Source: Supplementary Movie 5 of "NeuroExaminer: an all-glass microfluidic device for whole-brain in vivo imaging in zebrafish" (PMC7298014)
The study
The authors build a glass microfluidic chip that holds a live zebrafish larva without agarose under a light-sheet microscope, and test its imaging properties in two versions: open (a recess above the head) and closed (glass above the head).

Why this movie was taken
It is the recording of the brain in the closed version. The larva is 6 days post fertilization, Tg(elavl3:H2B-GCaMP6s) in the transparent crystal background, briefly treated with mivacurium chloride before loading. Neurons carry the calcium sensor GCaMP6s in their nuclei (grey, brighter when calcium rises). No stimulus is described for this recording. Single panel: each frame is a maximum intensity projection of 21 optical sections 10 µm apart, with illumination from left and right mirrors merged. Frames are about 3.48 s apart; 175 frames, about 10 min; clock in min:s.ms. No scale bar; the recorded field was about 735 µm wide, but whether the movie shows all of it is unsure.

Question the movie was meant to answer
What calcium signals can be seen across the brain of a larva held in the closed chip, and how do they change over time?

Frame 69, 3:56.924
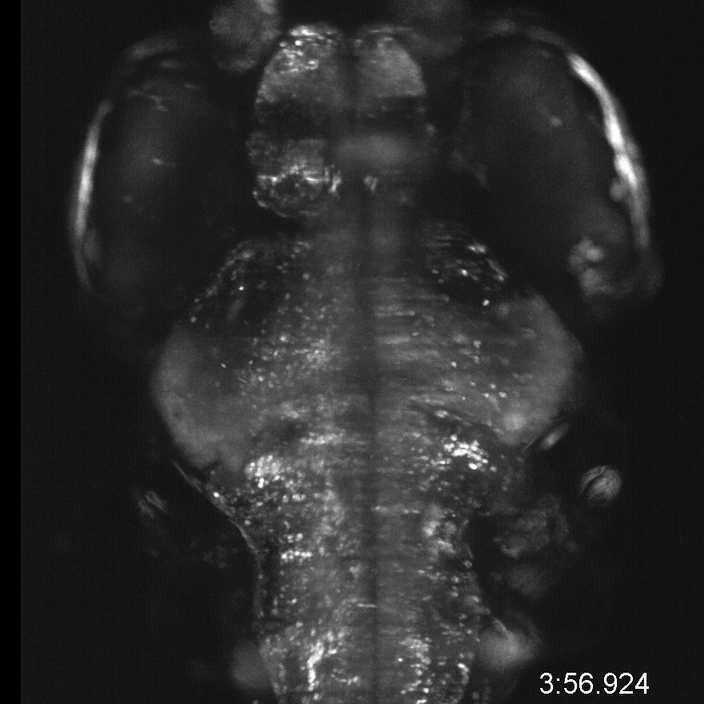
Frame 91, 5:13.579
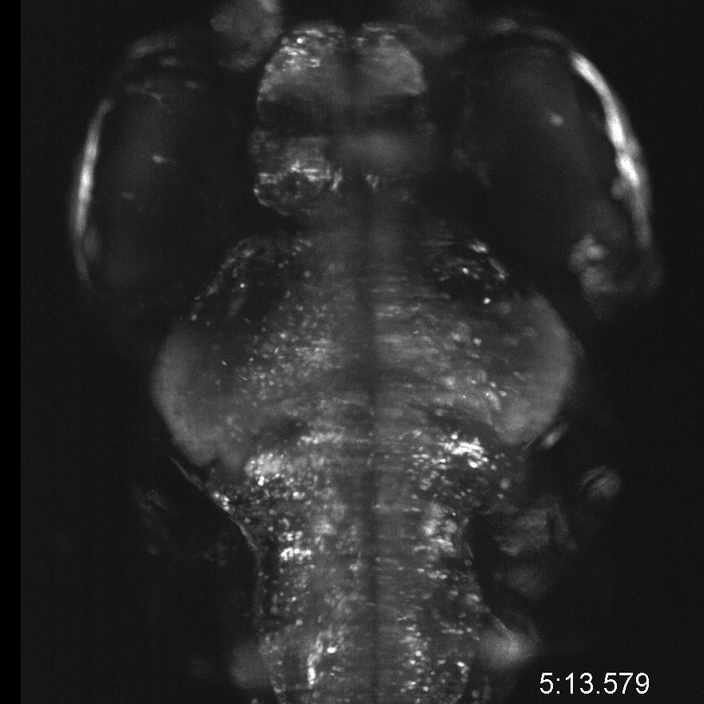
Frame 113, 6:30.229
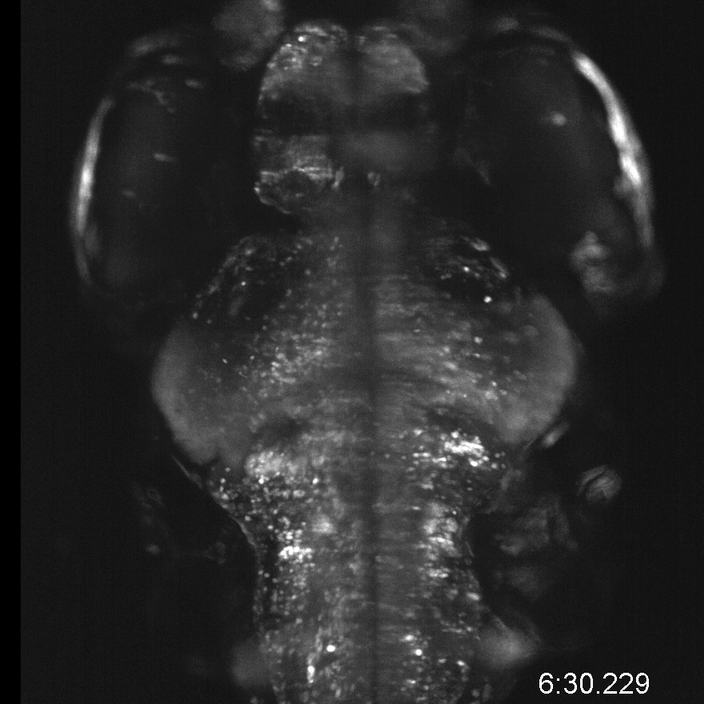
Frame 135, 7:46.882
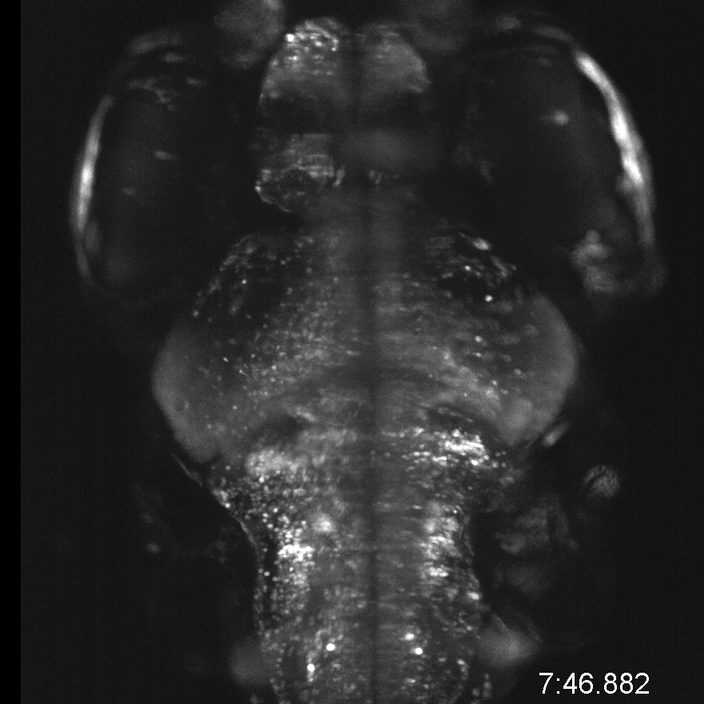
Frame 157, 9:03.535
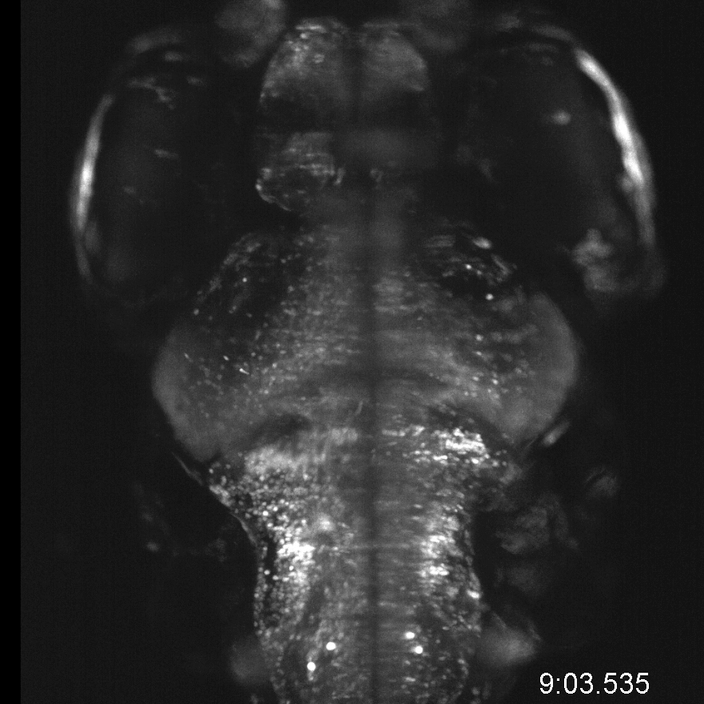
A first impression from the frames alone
A slow bilateral rise of lateral hindbrain signal as the bouts fail. Frames: lateral hindbrain nuclei brighten from about 3-4 min, steadily and without steps, then spread along the hindbrain and quicken near the end, while the forebrain dims. The opposite directions argue against a global gain change. Inference: two very different causes fit. It could be sustained firing of a population that suppresses motor drive: other work in larval zebrafish describes noradrenergic neurons, radial astrocytes and lateral medulla GABAergic neurons that stop swimming after futile attempts. It could also be stress such as low oxygen, acid or light damage with calcium overload. The timescale of minutes is longer than the usual passive state.

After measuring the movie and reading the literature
Hindbrain sides slowly brighten in closed chip
In a zebrafish larva held in a closed glass chip, most of the brain cells measured on both sides of the hindbrain brightened smoothly for about six minutes; a second closed-chip movie shows the start of a similar rise and the single open-chip recording does not, but the cause was not tested.

What was not tested comes first. No file contains a calcium-insensitive marker, an oxygen or pH reading, a heartbeat record or a release test. The cause is therefore inferred, and two closed recordings against one open recording cannot prove an effect of the chip.

What is seen is clear. In the larva under glass, both sides of the hindbrain brighten smoothly, 2.34-fold left and 2.21-fold right from frame 75 to the end. When cells are chosen from the first 70 frames, 88 of 113 rise more than 1.2-fold and 6 fall; chosen just before the rise, 52 of 83. My earlier count of 88 of 94 was biased by choosing bright late cells. The depth-summed signal grows and the background stays flat, so drift and gain are unlikely. It is not purely lateral hindbrain: the cerebellum rises and the tectum follows late, while the caudal hindbrain as a whole does not rise.

Movie 9, also closed, shows the beginning of a similar rise. Between bouts, the lateral signal at 20-40 um was level until about 165 s, higher at about 207 s (for example 36.9 to 43.7 left, 23.5 to 27.6 right at 40 um), and reached 75 and 60 at the end. Midline bouts continued after that, peaking near 240, 266 and 289 s. The open recording lacks a bilateral rise over its ten minutes.

The first reader tied the rise to failing bouts. In Movie 9 bouts had not failed. In the main movie the right side starts before the last detected bout, but the left is clear only afterwards. Failure of bouts is thus not needed, though one movie carries most of that argument. The futility circuit also fits poorly in duration and in its relation to swimming.

My preferred reading, about 45%, is an early hindbrain-first loading with calcium under stress. The nearest paper I opened, PMC5583756, saw calcium waves begin in hindbrain in 15 of 26 larvae after cardiac arrest and suggests hindbrain is the more vulnerable region. This helps explain the spared forebrain, and makes the finding a probable case of a known kind. Evidence against includes cells that do not rise, few saturated cells, and continuing bouts. Selective brainstem firing remains the main rival.

The source paper does not report it. Fig. 2 and Supplementary Fig. 2 show times and traces from before most of the rise. What may be new is small: two mirrored starting foci, and onset while bouts still occur. For users of such chips, it is a reason to check oxygen, flow and recovery before calling late activity resting.

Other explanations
1. Sustained firing of selected brainstem cells, for example gas- or acid-sensing or breathing-related (about 22%). For: two mirrored foci, two pairs of caudal nuclei that stay on, and a substantial minority of cells that do not rise. Against: smooth shape, spread. No cell-type marker; untested. It may precede loading.
2. Light damage (about 13%). For: long side illumination. Against: the open recording does not ramp; but laser power is not given, and glass could change the dose. Untested.
3. Futility circuit, L-MO and noradrenergic medulla cells (about 10%). For: lateral medulla position, sustained activity. Against: published passivity lasts tens of seconds and L-MO is anticorrelated with swim vigour, whereas the lateral box here moves with the bouts (r = 0.96). That box is a projection and scatter may inflate r, and swimming was not recorded.
4. Mivacurium or mechanical pressure from the holder (about 6%). Untested.
5. Drift, focus, merging or display artefact (about 4%). Against: z-sum, flat background, second movie. No marker, so not fully excluded.

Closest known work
PMC5583756 (opened, passages) is nearest: 7 dpf HuC:GCaMP5 larvae after cardiac arrest; calcium wave begins in hindbrain and moves to midbrain and telencephalon, 15 of 26 versus 0% of controls, with overload. Same: hindbrain first, rise in neurons, forward spread. Differs: imposed arrest, latency about 30 min, wave through the whole brain, lateral view. Left as new: two mirrored dorsolateral starting foci, two pairs of caudal cells, and a slow rise while bouts still occur in an untreated held larva.
PMC11790490 (opened, passages): slow calcium waves over minutes after lethal electrical stunning in H2B-GCaMP6f larvae. Differs: lethal shock, tectum.
PMC12265949 and PMC12889612 (opened, passages): L-MO in futility-induced passivity. Same place in broad terms; shorter, and anticorrelated with swimming.
PMC8027497 (opened, one passage): rat NTS responses to gas, scored only when rapid.
PMC7298014 (opened): source paper, does not mention it.

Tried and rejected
"Nearly all nuclei rise" (my own first count): withdrawn, since late-frame picking inflated it.
"All five depths in Movie 9" as stated before: narrowed. At 0 um the left side only returns to its starting level (61.5, lowest 54.9, end 62.4).
"Forebrain dims, so it is not a gain change": dimming also occurs in the open fish, and in Movie 9 the habenular region at 30 um rises (43.5 to 58.7). Flat background and z-sum carry the argument instead.
Drift into the volume: unlikely but plane matching was crude.
Open movie: trough detector gives 5.2% of hindbrain pixels above 1.3, main movie 63.9%, Movie 9 14.9-22.1% against 3.5-7.6% in its tectum. A patch at the open fish's right edge rises (46.1 to 54.4) while the left edge falls (46.4 to 30.6), one-sided and consistent with sideways drift.
In its first five minutes the main movie itself gives only 9.4%, so a short movie can miss it; the open movie runs the full ten.
Movie 10 opened, not analysed.

